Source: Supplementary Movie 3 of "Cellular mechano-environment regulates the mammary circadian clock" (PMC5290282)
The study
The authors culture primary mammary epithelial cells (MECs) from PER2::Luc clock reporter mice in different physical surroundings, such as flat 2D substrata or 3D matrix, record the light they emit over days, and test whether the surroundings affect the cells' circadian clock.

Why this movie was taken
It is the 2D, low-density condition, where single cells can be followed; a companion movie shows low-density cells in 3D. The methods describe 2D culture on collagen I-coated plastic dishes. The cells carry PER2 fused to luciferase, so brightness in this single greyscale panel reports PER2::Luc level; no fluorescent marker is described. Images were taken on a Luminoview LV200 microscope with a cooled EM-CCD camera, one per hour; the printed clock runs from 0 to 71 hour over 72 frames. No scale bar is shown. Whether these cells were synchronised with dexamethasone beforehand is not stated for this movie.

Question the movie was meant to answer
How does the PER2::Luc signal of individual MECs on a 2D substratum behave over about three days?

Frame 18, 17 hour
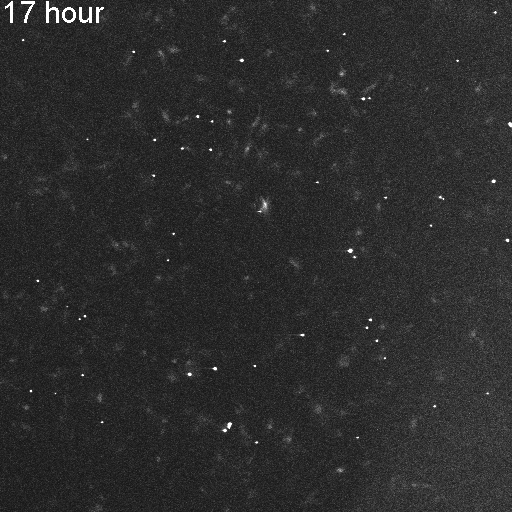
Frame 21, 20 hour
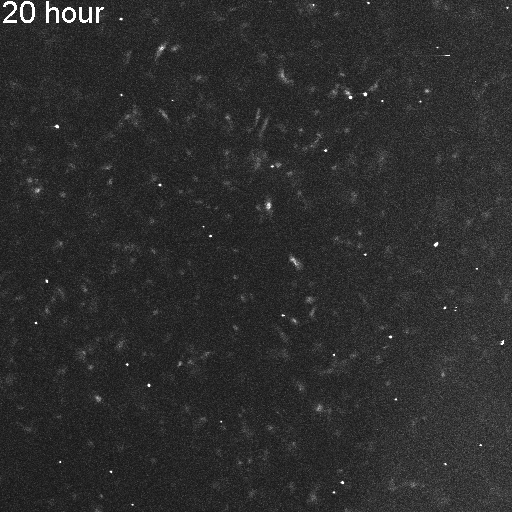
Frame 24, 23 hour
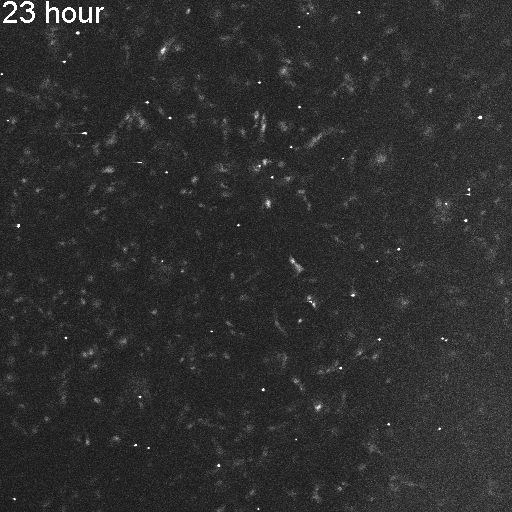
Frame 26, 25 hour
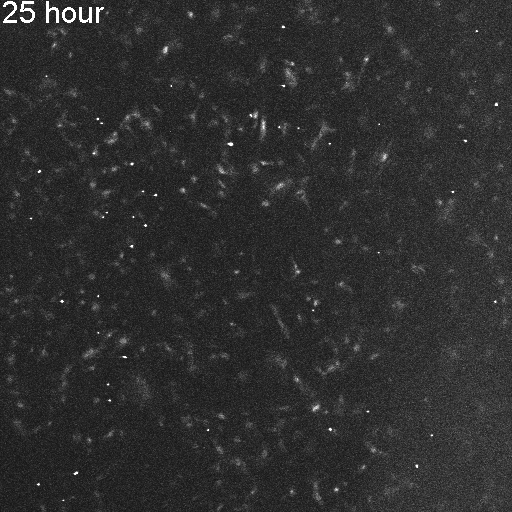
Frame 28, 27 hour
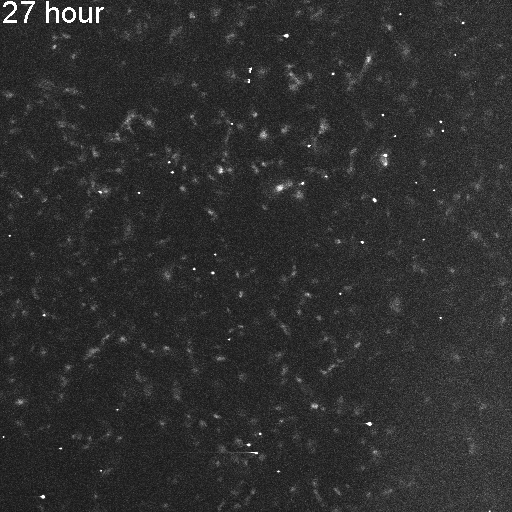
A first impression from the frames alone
Bright cells repeat one sequence: diffuse or elongated while rising, compact-cored at peak, small while fading. Frames: the early riser is elongated through hour 16, compact from 17 and fades while small to about 27. The next cell is elongated at hours 25-27, round by 28-29 and fades compact to 34. Another is elongated at hours 38-40, intense and compact at 42-44, then fades. A fourth is diffuse at hour 60, sharp-cored by 64 and fades compact by 71. The right-hand cell goes from a broad oval to a tight body before fading. The notes treat these as cell rounding. Established knowledge: PER2 accumulates and enters the nucleus before being degraded. Inference: part of the apparent compaction could be PER2::Luc moving from spread cytoplasm into the nucleus, so the bright core with a faint halo would be nuclear PER2. Alternatives are real rounding, clock-linked adhesion, pre-death retraction, focus, or a bias because only the core stays above background as light falls.

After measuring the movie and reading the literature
Clock-protein glow is spread rising, compact fading
In one movie of flat-cultured mouse breast cells, about three quarters of 324 measured pulses of clock-protein glow were more compact while fading than while rising at the same brightness; whether the protein moves or the cell changes shape was not tested.

The test that would settle the cause, a nuclear marker with a cell-volume marker, cannot be run on this movie, and the two indirect substitutes did not favour the nuclear reading. What stands is the observation.

Flat-cultured mammary cells change the shape of their PER2::Luc glow through each daily pulse. The named cells begin wide, gain a bright core and fade as the core alone. Because each cell passes through the same brightness twice, the worry that dimming hides the edges can be tested. At equal light the core share is 0.46 fading against 0.30 rising in the early riser, and 0.48 against 0.25 in the hour 60-71 cell.

Across automatic tracks, about 246 of 324 pulses agree, and 45 of the brightest 50. About 78 do not, and one bright neighbour of the early riser spreads as it fades. A fixed profile dimming in the same noise gives no difference and a synthetic shift is recovered. Isolated, motion-matched and out-of-step cells keep the effect. Rounding in the literal sense is not general: axis ratio barely changes.

In 237 aligned pulses the halo is at 34% and the core at 79% three hours after peak. The fitted lag is 1.4-1.7 h, but a simpler centroid gives 0.4-0.8 h, and halo and core rise almost together.

My inference is that wide light is cytoplasmic PER2, lost first when synthesis falls, while nuclear PER2 persists (about 0.5). The core does not gain as the halo vanishes, and 17 of 23 recurring sites are wide again on the next rise, though same-cell identity is unproven. Against it: no halo lead on the rise; fading patches are as wide as round 3D cells; neither 3D movie shows the effect; acinus texture is mixed. Daily rounding or retraction of spread cells therefore stays at about 0.35.

Figs 5 and 6, which show this imaging, give total light and static pictures only; the text and supplements were read by passages. Of the papers opened, knock-in PER2 cells sometimes showed weak early cytoplasmic signal that could not be measured, while PER2::VENUS fibroblasts had compartments in phase. Nuclear PER2 outlasting cytoplasmic PER2 is near textbook expectation. What is left as new is the brightness-matched count in one 2D movie, with its cause open.

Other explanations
1. Clock-phased rounding, retraction or detachment (about 0.35). For: fading width equals round 3D cells; cells move and change outline; absent in 3D cells that cannot spread. Against: core does not gain as halo vanishes; axis ratio nearly constant; needs re-spreading each day. Not excluded.
2. Fixed profile dimming into noise (below 0.03): excluded by equal-flux matching and the synthetic null.
3. Movement blur while rising (about 0.04): mean displacement 1.74 vs 1.84 px/h; 99 motion-matched tracks keep the effect. Against me: change in C38 correlates with change in displacement (r=-0.44 in the brightest 50), partly perhaps tracker jitter.
4. Focus, cell height or crowding (about 0.06): isolated tracks and cells peaking in opposite field phases keep it; cell height cannot be checked.
5. Pre-death retraction (below 0.03 as general cause): too common, and the field brightens again.
6. Cosmic rays, saturation, camera lag (below 0.02): removed, or would act the other way; absent in the 3D movie.

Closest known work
Nearest, opened (passages): PMC8213786, PER2 knock-in U-2 OS cells, nuclear signal 8-12 h per cycle; a weak cytoplasmic signal before nuclear accumulation in some cells could not be separated from autofluorescence. Same direction as the compartment reading; differs in cell type, reporter and lack of quantification.
PMC4963210 (opened, passages): PER2::VENUS; mostly nuclear at all phases; in fibroblasts weak cytoplasm in phase with nucleus, no gated entry. Evidence against the reading, though it reports degradation in cytoplasm after export.
PMC8795536 (opened, passages): CRY-dependent nuclear retention of PER2 in SCN, nuc:cyto about 2.
PMC3315561, PMC3911982 (opened, passages): single-cell PER2::LUC in fibroblasts and hepatocytes; whole-cell light, cell area; no within-cell distribution found.
PMC5897718 (opened, passages): same group, 2D/3D clocks; none found.
PMC6890458, PMC12218236: abstract openings only.
Left as new: a brightness-matched count that PER2::Luc patches in 2D epithelial cells are more compact on the fade; cause open.

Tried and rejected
Dimming only: rejected. General elongated-to-round change: not supported. Core width to exclude rounding: failed, 3D round cells are as narrow. Acinus texture as a nuclear test: mixed, acini move, shrink and leave the crop. Repeat in 3D: negative, 0 of 2 movies. Motion and crowding: do not remove the effect. Same-cell identity of the bright cells near one spot at hours about 22, 43 and 67: plausible, not proven.

